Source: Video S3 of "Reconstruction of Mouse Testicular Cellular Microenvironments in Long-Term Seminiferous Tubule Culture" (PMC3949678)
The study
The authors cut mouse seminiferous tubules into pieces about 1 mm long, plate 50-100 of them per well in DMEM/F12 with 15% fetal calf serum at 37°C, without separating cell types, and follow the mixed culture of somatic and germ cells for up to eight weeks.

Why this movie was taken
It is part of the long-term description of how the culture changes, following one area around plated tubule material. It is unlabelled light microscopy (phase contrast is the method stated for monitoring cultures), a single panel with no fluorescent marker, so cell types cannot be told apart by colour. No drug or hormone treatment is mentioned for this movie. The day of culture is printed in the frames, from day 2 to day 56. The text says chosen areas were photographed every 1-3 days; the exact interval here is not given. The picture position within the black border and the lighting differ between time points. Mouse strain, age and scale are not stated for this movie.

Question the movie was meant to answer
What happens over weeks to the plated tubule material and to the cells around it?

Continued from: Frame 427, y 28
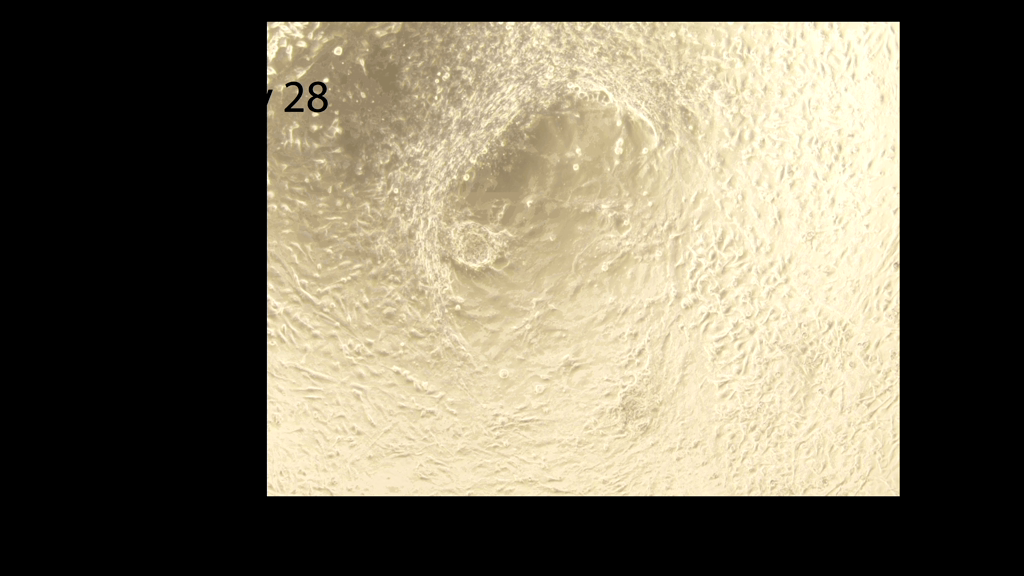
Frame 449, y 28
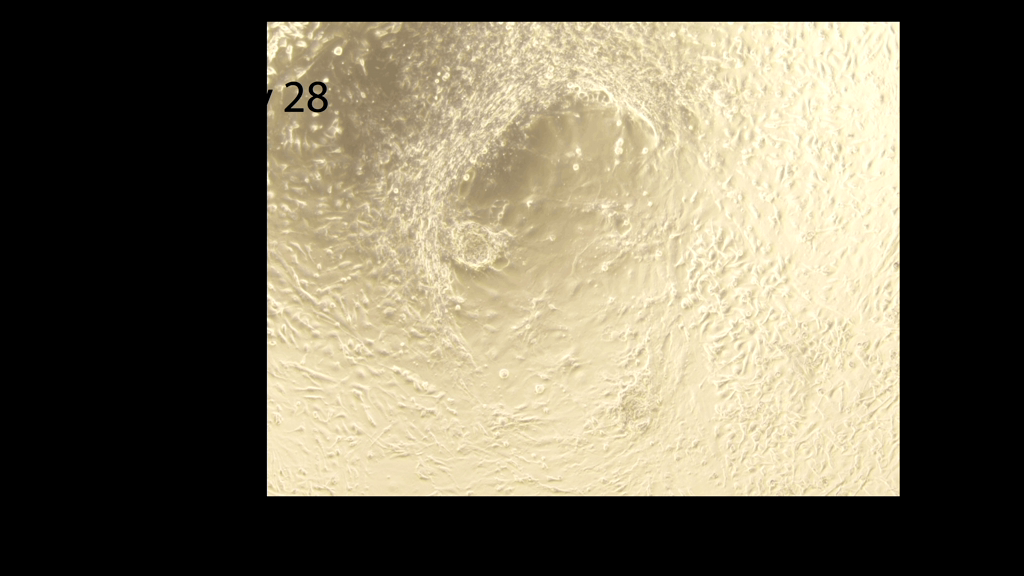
The culture shows no biological change here: the aggregate, the thick rim and the scattered round cells all keep their shape and place, as expected if one day 28 photograph is still being shown. It therefore cannot tell us whether traction on the aggregate has stopped or continues.

Finer detail does qualify the previous note. The aggregate's paler core has a granular, net-like texture, so it still appears to contain cells or debris; a thinned or emptied centre is less certain than I suggested. A small blister-like outline sits at its edge, perhaps a swollen or dying cell or a fluid-filled space.

Below the aggregate, the rim tapers into a narrow strand that merges with the flat sheet, and faint streaks fan out from the aggregate's lower side. These probably are thin cells or folds anchoring it, which would fit a sheet under tension, although a still image cannot show force.

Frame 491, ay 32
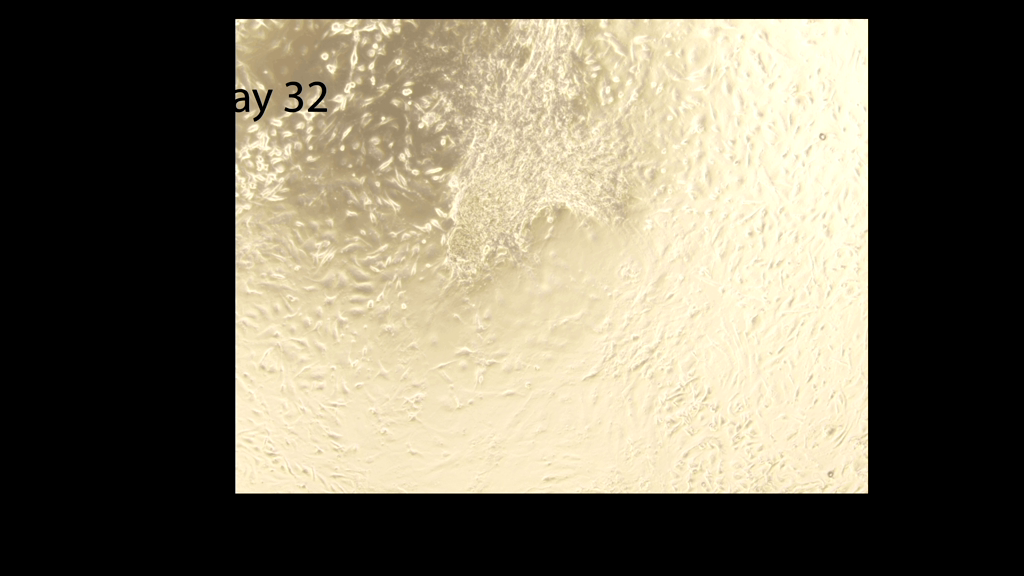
The overgrown somatic sheet is collapsing inward, drawing its rim and the central aggregate into one dense mass. At day 30 the aggregate was already fused to the thickened end of the rim, while a taut strand still arched around the other side of the flat area. The apparent loss of tension at day 28 was therefore temporary or a matter of focus. By day 32 that long arch and strand are gone. A compact, granular mass with a short concave edge takes their place, and the aggregate is barely distinguishable at its tip.

So large a change within two days fits contractile, perhaps myoid-like, cells shortening a sheet whose anchorage partly failed, rather than growth alone; the release itself is not seen. The smaller tubule remnant, still a dark granular mound beside a raised fold at day 30, is gone as a mound by day 32, although the ground where it stood is still in view. It may have been pulled in, flattened or lost; crowded elongated cells near that place could be what is left of it.

Beside the mass, many short, refractile cells now stand apart, consistent with retraction or loosened contacts. Flat, elongated cells still cover ground elsewhere, so the collapse is local.

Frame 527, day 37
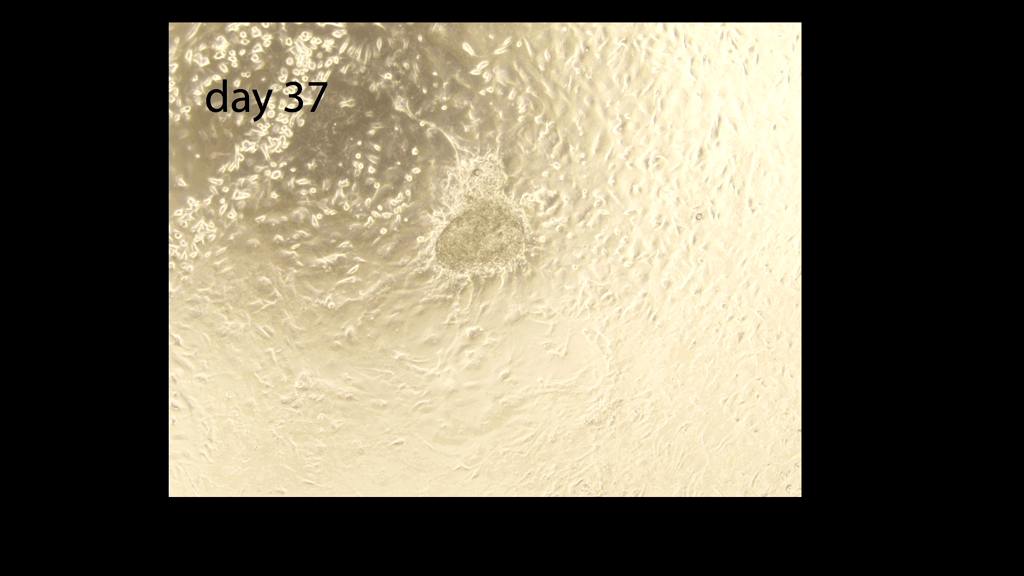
The collapsed sheet is drawing together and rounding into a compact, spheroid-like body. Up to day 35 the mass changed slowly: it still ran as a broad granular band away from the flat area, its concave edge had filled in, and new arched strands tied it to the sheet below. By day 37 the band is gone, leaving a dense, smooth-edged oval with a shaggy collar, a small looser lobe and one long tether along the side where the band lay. Contractile, probably myoid-like, cells may have drawn the band in once its attachments failed, with cohesion rounding the mass; part of it could also have torn off and been lost.

A dense granular core was already visible at one corner at day 35, so the aggregate probably survived the collapse as its focus. The oval covers about two and a half times the aggregate's area before the collapse, so it has probably taken in many cells of the rim rather than being tubule remnant alone.

Separate refractile cells and flatter ones occupy the vacated ground, either left behind or recolonising it, and short ones form a dense band farther out. Below, elongated cells and ridges now cross the formerly smooth area, some fanning from the oval and some meeting at a star-shaped knot, consistent with renewed anchorage and tension.

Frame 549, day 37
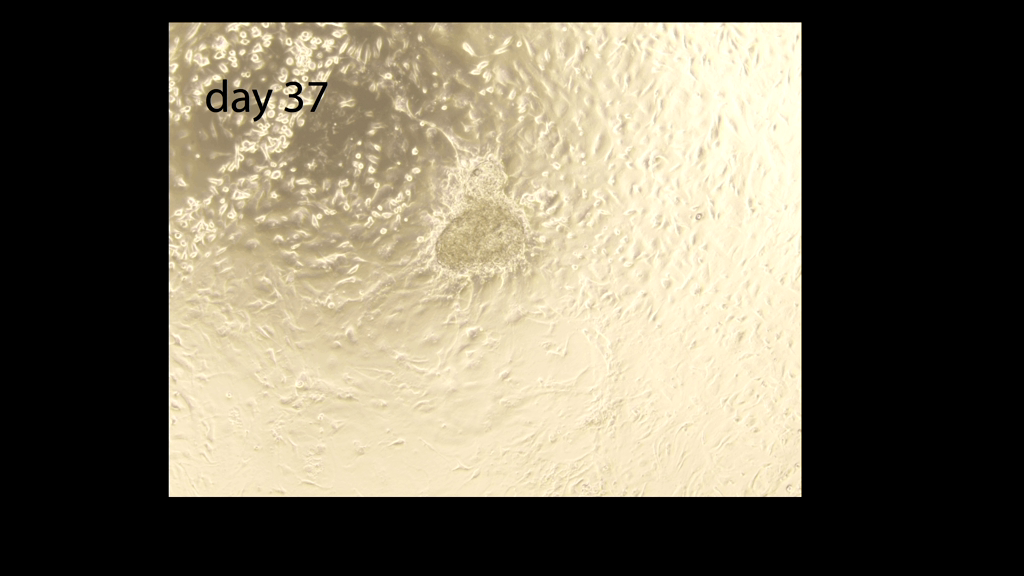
The culture shows no biological change here: the oval body, its shaggy collar, the long tether and the separate refractile cells all keep their shape and place, as expected if one day 37 photograph is still being shown. This stillness cannot show whether the body is still tightening.

Faint detail resolves better on the flat side. Several short strands leave the oval's lower rim and merge into very thin, spread cells, and low ridges beside them run toward the body. Those strands are probably elongated somatic cells or stretched folds that anchor it to the sheet, so the body appears attached on this side as well as by its tether. Smooth patches remain between the ridges, and whether they hold extremely flat cells or bare dish cannot be decided. The oval itself is evenly granular, with no visible tubule lumen, although its thickness could hide internal organisation.

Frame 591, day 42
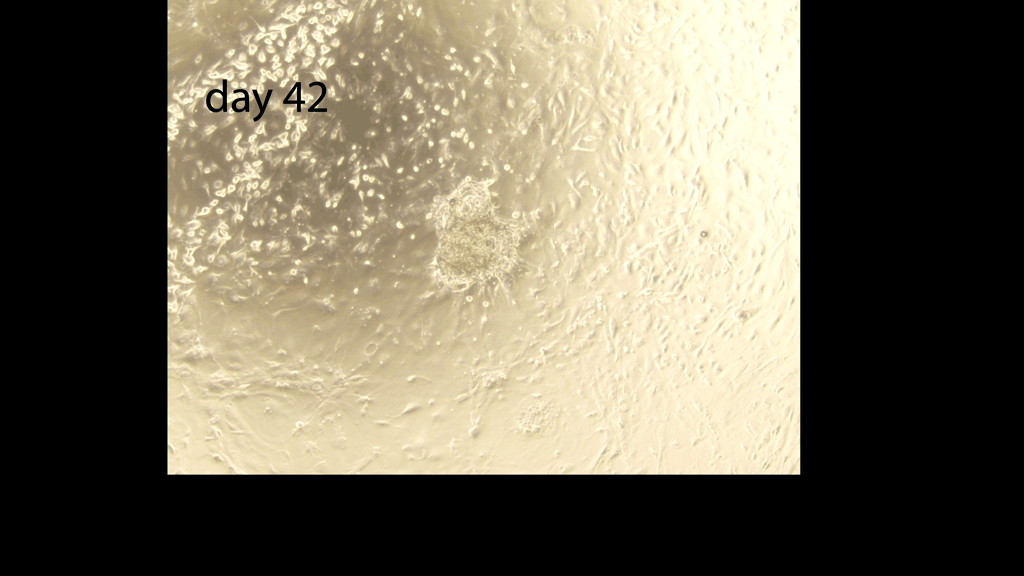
The compact body is loosening again while the sheet that anchored it rearranges. By day 39 its smooth oval edge had become ragged, its centre paler, and the long tether was no longer visible; fine granular material lay beside its upper lobe. By day 42 it is a lighter, two-lobed mound with short spikes around its rim, its main part slightly smaller than at day 37. Cells probably spread out of it or died and detached, and loss of the tether could have relaxed it, though flattening alone would also make it paler.

Just below it, most of the ridges and longer strands have faded, leaving a smoother area, so the tension inferred there at day 37 did not last. Farther out, several spiky, star-shaped knots of elongated cells, perhaps myoid or fibroblast-like, stood separately at day 39 and by day 42 are joined in one band with star-shaped junctions. Traction has probably persisted there and linked neighbouring knots. A small cobblestone-like cluster nearby was already present at day 39 and is broader by day 42, as if its cells were spreading or dividing; it could be cohesive epithelial-like or germ cells.

Short, refractile cells now occupy more of the vacated ground, consistent with recolonisation, although division is not visible and some may be rounding up.

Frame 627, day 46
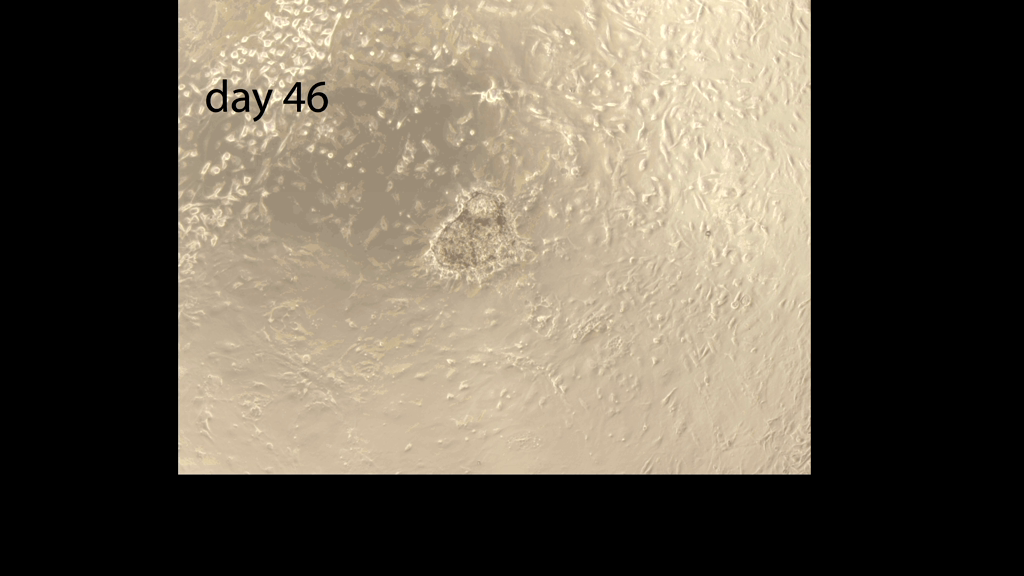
The aggregate has stopped dispersing and is drawing in its upper lobe, while the free refractile cells around it decline. At day 44 it kept two lobes, with fine strands fanning into the sheet; by day 46 its upper lobe is smaller, its outline more triangular and its granular core darker inside a refractile rim, while its main part is no smaller than at day 42. Cohesion or contraction could do this, although dying cells or debris could also darken the core, and dimmer lighting adds to the effect. The loosening at day 42 was therefore not steady disintegration.

Near the aggregate, many short, refractile cells have disappeared, leaving scattered groups and a dense patch farther out. They may have flattened into the sheet, died or detached, so the recolonisation suggested at day 42 was at best partial for this cell form.

The star-jointed band was still tight at day 44, with elongated cells fanning from its end, and only by day 46 has it loosened into shorter streaks around a spiky knot, so traction there weakened late. The cobblestone-like cluster remains recognisable but fainter, probably flattening into the sheet. Groups of thin-walled, ring-like cells and small rough clumps now lie in the sheet; they could be swollen, very flat or newly gathered cells.

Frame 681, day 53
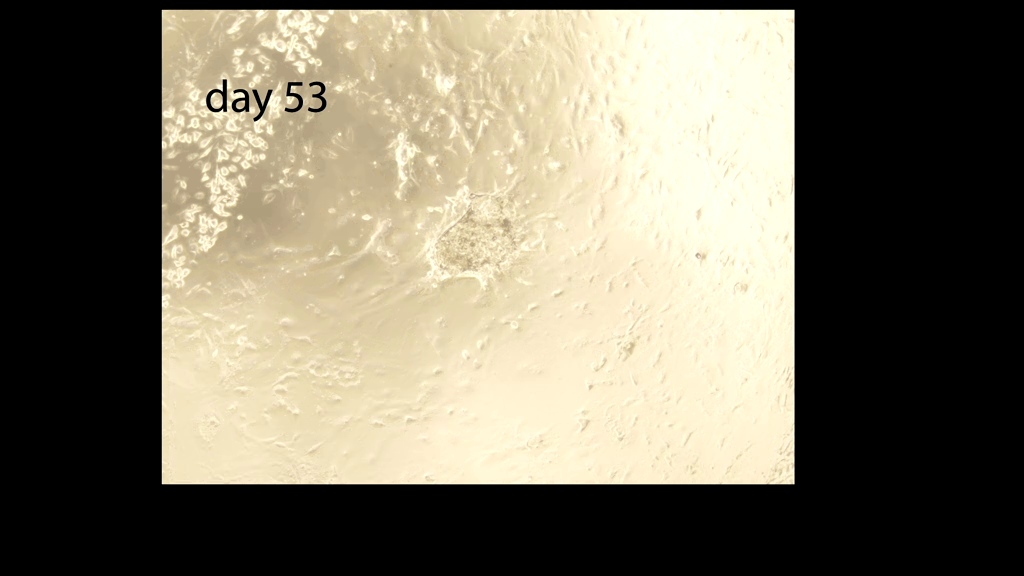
The aggregate persists as a coherent, anchored body while the cells around it sort and regroup. At day 49 it was still triangular, with a pointed upper lobe and a smooth outline. By day 53 the paler upper lobe is broader and less pointed but still distinguishable, and the whole body has a ragged refractile collar with short processes reaching into the sheet. Cells at its rim are probably spreading or pulling on the sheet, or contractile cells have settled around it. Its paler core does not support continued darkening, though brighter lighting contributes.

The free refractile cells have become more sharply confined. The dense outer patch was already a distinct band at day 49, once most cells between it and the aggregate had thinned out, and at day 53 its short, separate, partly rounded cells still border flatter ground. This suggests selective adhesion or crowding, so their decline by day 46 was local. Between band and aggregate, some cells now form a thick refractile strand and a branched streak, probably through traction or adhesion.

The rough clumps noted at day 46 are gone. New small granular ones lie among elongated cells elsewhere, perhaps local condensations or dying cells; overexposure hides much of that sheet.

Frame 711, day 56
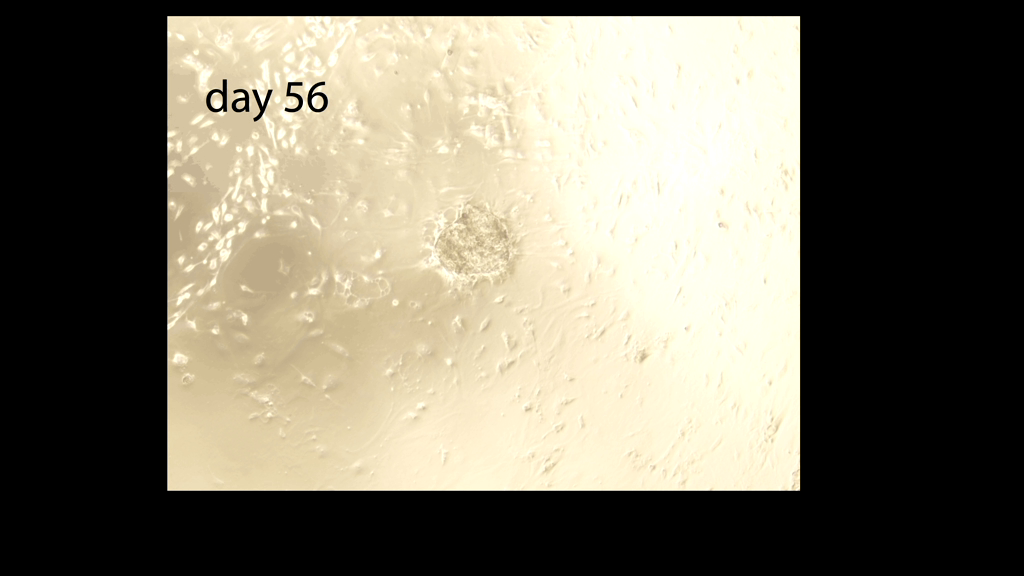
The aggregate is rounding again at eight weeks, while the free cells beside it respread. Since day 53 its paler upper lobe has merged into or left the body, which is now nearly circular; its main part is about as large as before, so the change is in shape more than in bulk. Rounded, refractile cells still line its rim and short processes still reach into the sheet. Cohesion or contraction by myoid-like cells would explain this.

In the outer band, many short, partly rounded cells have become spindle-shaped and lie along its length, more loosely spaced. They have probably re-adhered and aligned with local tension, so at least some were probably viable, and the band has loosened rather than vanished. The thick strand and branched streak are no longer recognisable.

Beside the aggregate lies a chain of large, thin-walled rings, perhaps vacuolated or swollen cells or fluid-filled spaces. A similar, smaller group lay in the sheet farther off at day 53, so this form is probably recurrent rather than new.

Over the movie, tubule material lost its form, and a compact aggregate that probably combines one remnant with collapsed sheet remains on a repeatedly remodelled somatic layer. Whether it holds germ cells or a tubule-like interior cannot be told without markers.

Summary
A seminiferous tubule is held together by basement membrane, myoid cells and Sertoli–germ cell contacts. Cutting it breaks this enclosure, and serum generally favours attachment and growth of somatic cells. At day 2 two dense tubule masses lay amid shed round cells. Elongated, probably myoid or fibroblast-like cells radiated out by day 4, joined others that appeared away from the masses, and formed a near-continuous sheet by day 6, while the masses shrank. Round cells clustered around days 7-11 and again at day 18, but few remained by day 24. The sheet sorted into territories by days 8-10 and built a thick rim around a narrowing flat area by day 24. The larger remnant, a rounded aggregate by day 14, moved against this rim by day 26; the smaller one stayed a separate mound until day 30. Rim and aggregate merged into one mass by day 32, which became a compact oval by day 37, consistent with contractile traction and cohesion. The oval, about two and a half times the area of the earlier aggregate, became ragged and two-lobed by day 42, drew in its upper lobe from day 46, and was nearly circular at day 56.

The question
The movie answers the question partly. It shows clearly that the tubule material loses its tubular form and becomes compact while surrounding cells cover the dish (days 2-14), and that a coherent aggregate is present at eight weeks on a repeatedly remodelled sheet (days 24-56). Free round cells are mostly lost by day 24; the refractile cells abundant from about day 32 may be a different population. The final body is probably a composite of the larger remnant and collapsed rim, because it is much larger than the aggregate before they merged; that the remnant persists inside it is likely but not proven. The smaller remnant is no longer recognisable after day 30. Cell identity, viability, division and any tubule-like interior remain unanswered. The study's other long-term movies also end with compact aggregates, one after a similar rim at days 26-30, so the outcome is not unique to this field.

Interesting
1. The aggregate moved about one diameter to the rim (days 24-26), then the rim collapsed into a compact body (days 30-37). This could mean that myoid-like contraction reshapes the culture. The displacement is fairly certain, the mechanism is not. Peritubular myoid cells express smooth-muscle actin and drive tubule contraction [PMC5344232], and the study's angiotensin II movie shows more cell displacement than its vehicle control, but in a different field. Continuous imaging with blebbistatin, laser cutting of strands, and smooth-muscle actin staining would test it.

2. Round cells clustered twice (days 7-11 and 18) as single cells declined, then largely vanished. Adhesive regrouping of germ cells is possible, but dying or somatic cells would look similar. I am confident of the clustering, not of its cause. Tracking, DDX4 and GFRA1 staining, EdU and a viability dye would separate these.

3. Short, thick cells bordered flat, aligned cells along an edge that lasted from about day 8 to day 28, and a band of refractile cells stood farther out from about day 35 to day 53, loosening by day 56. Cell types may sort by adhesion, or local stiffness and crowding may set shape. My confidence is moderate for the borders and low for the cause. SOX9, smooth-muscle actin and cadherin staining, then remixing sorted cells, would test it.

